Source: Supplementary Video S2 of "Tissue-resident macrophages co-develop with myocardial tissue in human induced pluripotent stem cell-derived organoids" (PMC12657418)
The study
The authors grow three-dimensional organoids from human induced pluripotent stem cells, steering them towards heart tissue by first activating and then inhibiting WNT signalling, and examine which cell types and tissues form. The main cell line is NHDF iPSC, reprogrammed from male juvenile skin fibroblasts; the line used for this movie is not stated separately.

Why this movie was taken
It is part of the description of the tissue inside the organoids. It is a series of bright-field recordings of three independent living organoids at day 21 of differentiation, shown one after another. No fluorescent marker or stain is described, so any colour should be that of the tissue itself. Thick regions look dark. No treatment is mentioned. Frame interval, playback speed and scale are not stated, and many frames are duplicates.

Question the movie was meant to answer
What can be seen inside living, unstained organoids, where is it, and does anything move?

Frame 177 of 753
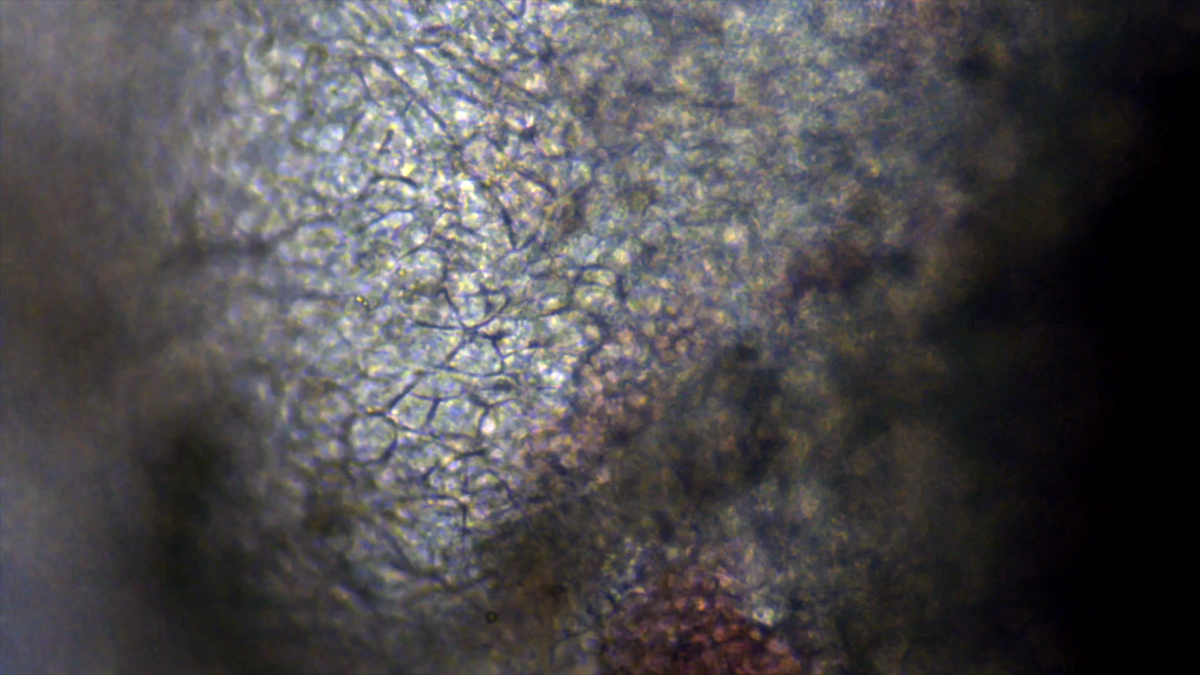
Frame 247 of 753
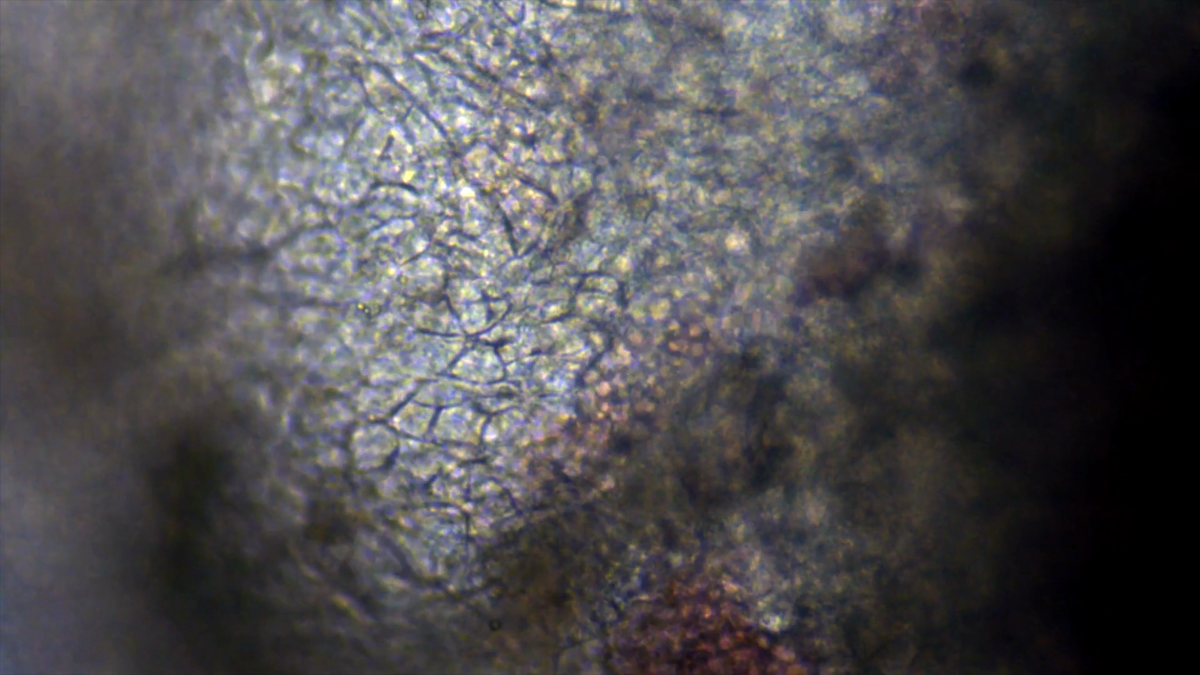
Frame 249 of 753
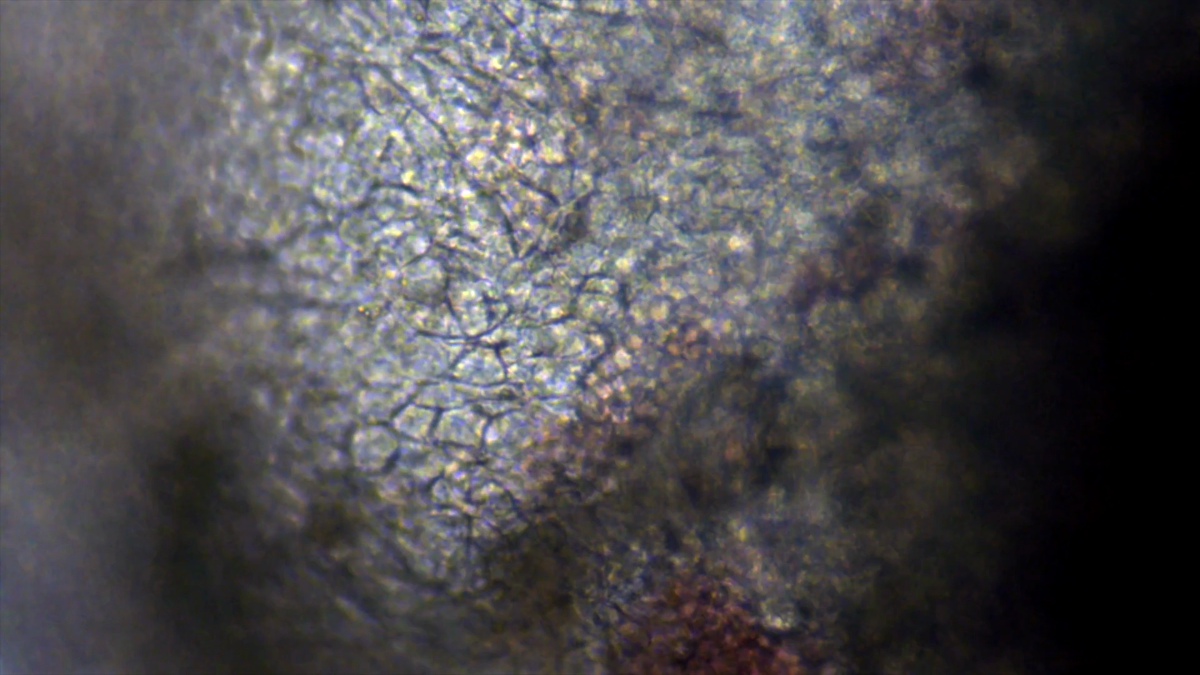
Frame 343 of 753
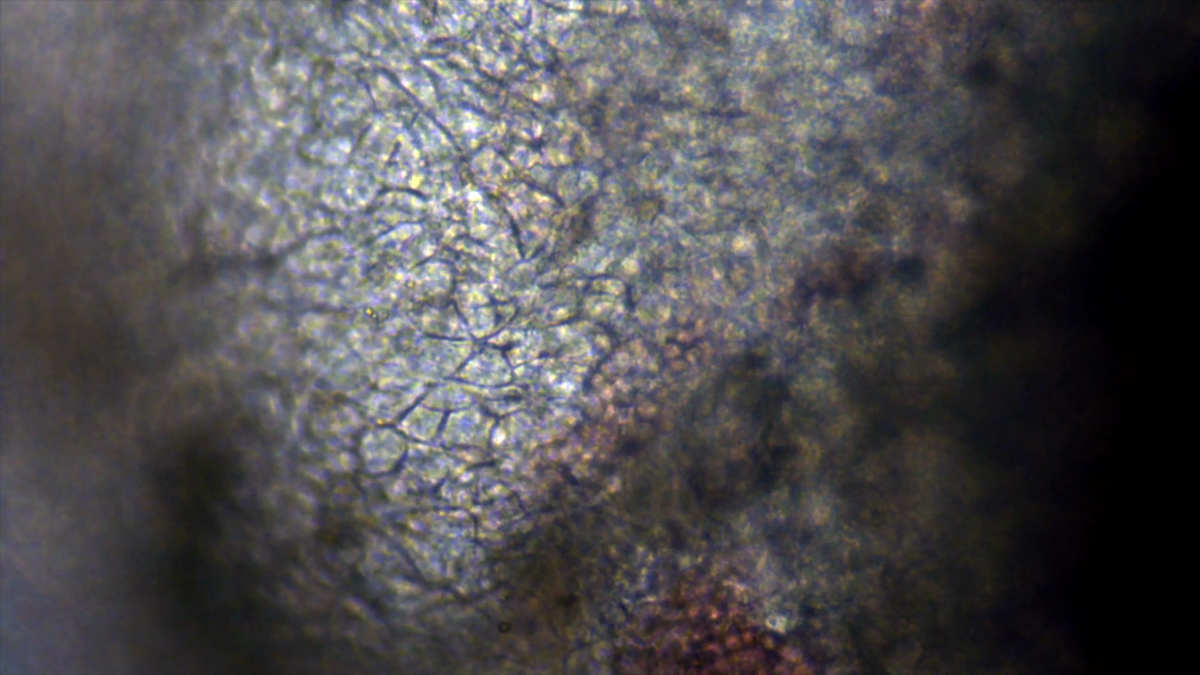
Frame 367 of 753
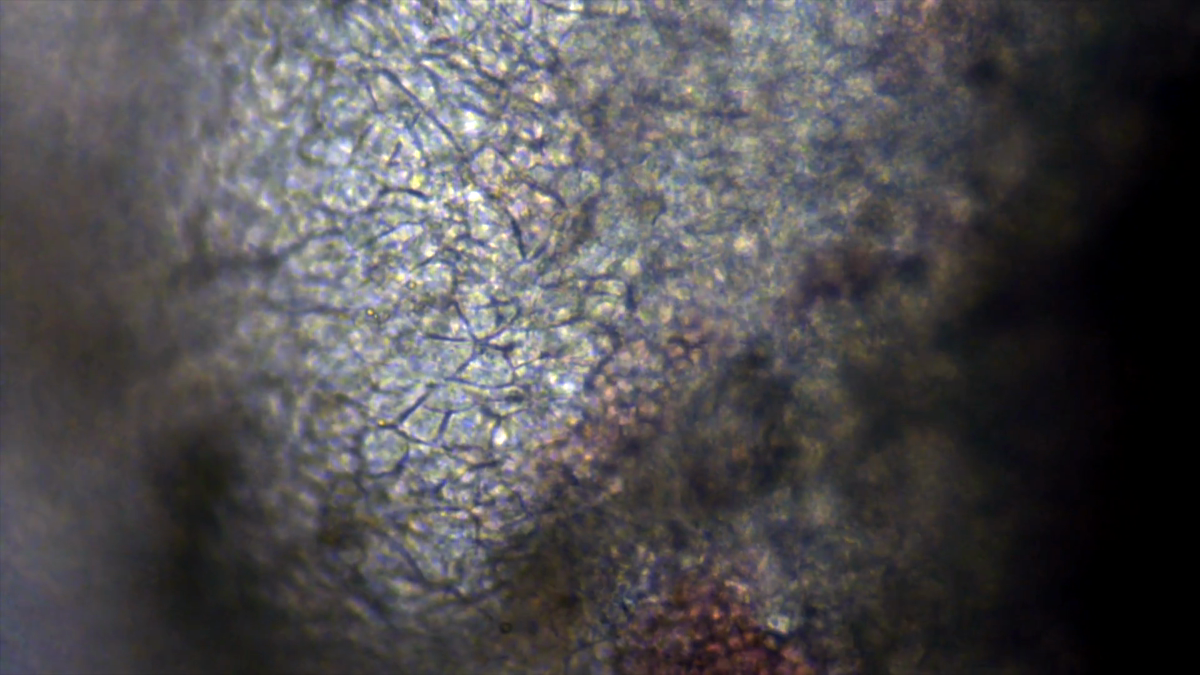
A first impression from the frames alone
Reddish cells collect along the edge of a translucent polygonal sheet in two independent organoids. Seen: the border band of the first organoid follows the sheet edge, and both patches of the third adjoin the dome. Inference: the repeated arrangement may mark a tissue interface where blood forms, as mesoderm next to endoderm does in the yolk sac, or a cleft where cells are trapped. Cells deep in thick tissue could be missed because they are not visible, which would exaggerate the association.

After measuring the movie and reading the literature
Red blood cells near clear tissue: unproven preference
Lab-grown heart organoids contain patches of red blood cells, and only one of four large patches in the two organoids with a clear sheet sits at the sheet's edge, so a preference for that edge is not shown; the paper already describes the red cells as blood in vessel-like cavities.

The tests that would settle this, three-dimensional mapping and staining of the sheet and vessel walls, cannot be run on the movie. What can be tested is whether red patches lie at the sheet's edge in projection, and there the evidence is mixed: 1 of 4 large patches in the two organoids with a sheet or dome does.

Seen: living day-21 cardiac organoids contain clusters of round red cells, in 3 of 3 organoids. Frames 1-175 and 177-367 are one organoid at two magnifications; the last clip does not register onto it, and the legend gives three independent organoids.

In the first organoid a faint reddish band follows the lower right border of the translucent polygonal sheet. Its densest patch lies beyond a strip of other tissue, at least 57 px away by the standard outline; a second large patch does touch the edge. In the last clip both large patches are near the dome but mostly off its edge: 8% of red pixels lie within 60 px, against 27% of visible tissue. Placing the red pattern at random within visible tissue gave no enrichment in the last clip under 16 of 16 settings, nor in the magnified first organoid, nor for its band alone. The low-magnification view was significant with looser sheet outlines and not with stricter ones; a synthetic edge band was always detected. Against my reading, red was nearer the outline than brightness predicts in three of four clips, one of them invalid because the patch was labelled sheet. Few patches mean a modest preference could be missed.

Best supported is the authors' account: erythrocytes packed in endothelium-lined cavities, rocked by the beating tissue. In the first organoid red areas move with the sheet, with relative sd below 2 px and no gross flow; the last clip could not be scored. This does not separate a vessel from a cleft.

Untested: that the border induces blood, as in the yolk sac. Fig 3K shows one blood-filled vessel under a thick epithelium, uncommented, and intestinal epithelium occurs in these organoids. An embryoid study showed such layering with markers, whereas blood-generating heart organoids make blood with almost no endoderm. Nothing in the movie identifies the sheet.

Verdict: red cells confirmed and already reported; nearness seen in one organoid only; edge preference not demonstrated; cause open.

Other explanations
(1) Endoderm-mesoderm blood-forming interface like yolk sac: about 12%. For: intestinal epithelium exists in these organoids (Supp Fig S1D); Fig 3K, one section, shows a blood-filled vessel directly under a thick epithelium; such layering is published with markers in a human embryoid. Against: the sheet is unidentified; no enrichment in D; blood-generating heart organoids make blood with almost all endoderm lost.
(2) Cells held in a cleft or cavity rim at the boundary, with no inductive role: about 12%. For: narrow band, passive movement. Against: 3 of 4 large patches are off the edge. Motion cannot separate a cleft from a closed vessel.
(3) Colour fringe or white-balance effect: under 3% for the patches, since red cells are resolved away from edges and at two magnifications. A fringe contribution to the faint band is not excluded.

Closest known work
PMC12657418 (source, opened): same movie and red cells in cavities; no sheet-edge statement found.
PMC10849971 (opened, passages; nearest to the interface idea): human embryoid foci with CD34+ vessel-like structures between FOXA2+ endoderm-like and Desmin+ mesoderm layers, erythroid cells by CD235a and haemoglobin, compared with yolk-sac blood islands. Differs: GATA6-induced embryoid, not a cardiac organoid, and marker-proven.
PMC11567889 (opened, passages): blood-generating heart organoids with haemogenic endothelium and an erythroid cluster, endoderm largely lost. Same heart-blood co-development; speaks against a needed endoderm border.
PMC9352713 and PMC8192303: title and abstract opening only.
Left as new: only the unproven nearness of one organoid's red band to a translucent sheet.

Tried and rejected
Clip D as clip A's organoid turned around: matched-scale search r<=0.18 versus 0.586 for A-B; an earlier free-scale search gave r 0.40-0.47 on small overlaps, set aside as chance, though it had no matched control of that overlap. Mirror views were tried only in the free-scale search. B p=0.051 rejected because the red patch was labelled sheet. Brightness alone: observed nearness exceeded the matched expectation in A, B and C, so it was not accepted as a full explanation. Motion in D could not be scored, aligned correlation 0.12-0.31. Clip C motion was not measured. First motion script failed. A's significance with loose outlines is reported but not accepted, because stricter outlines and the magnified view of the same organoid disagree.

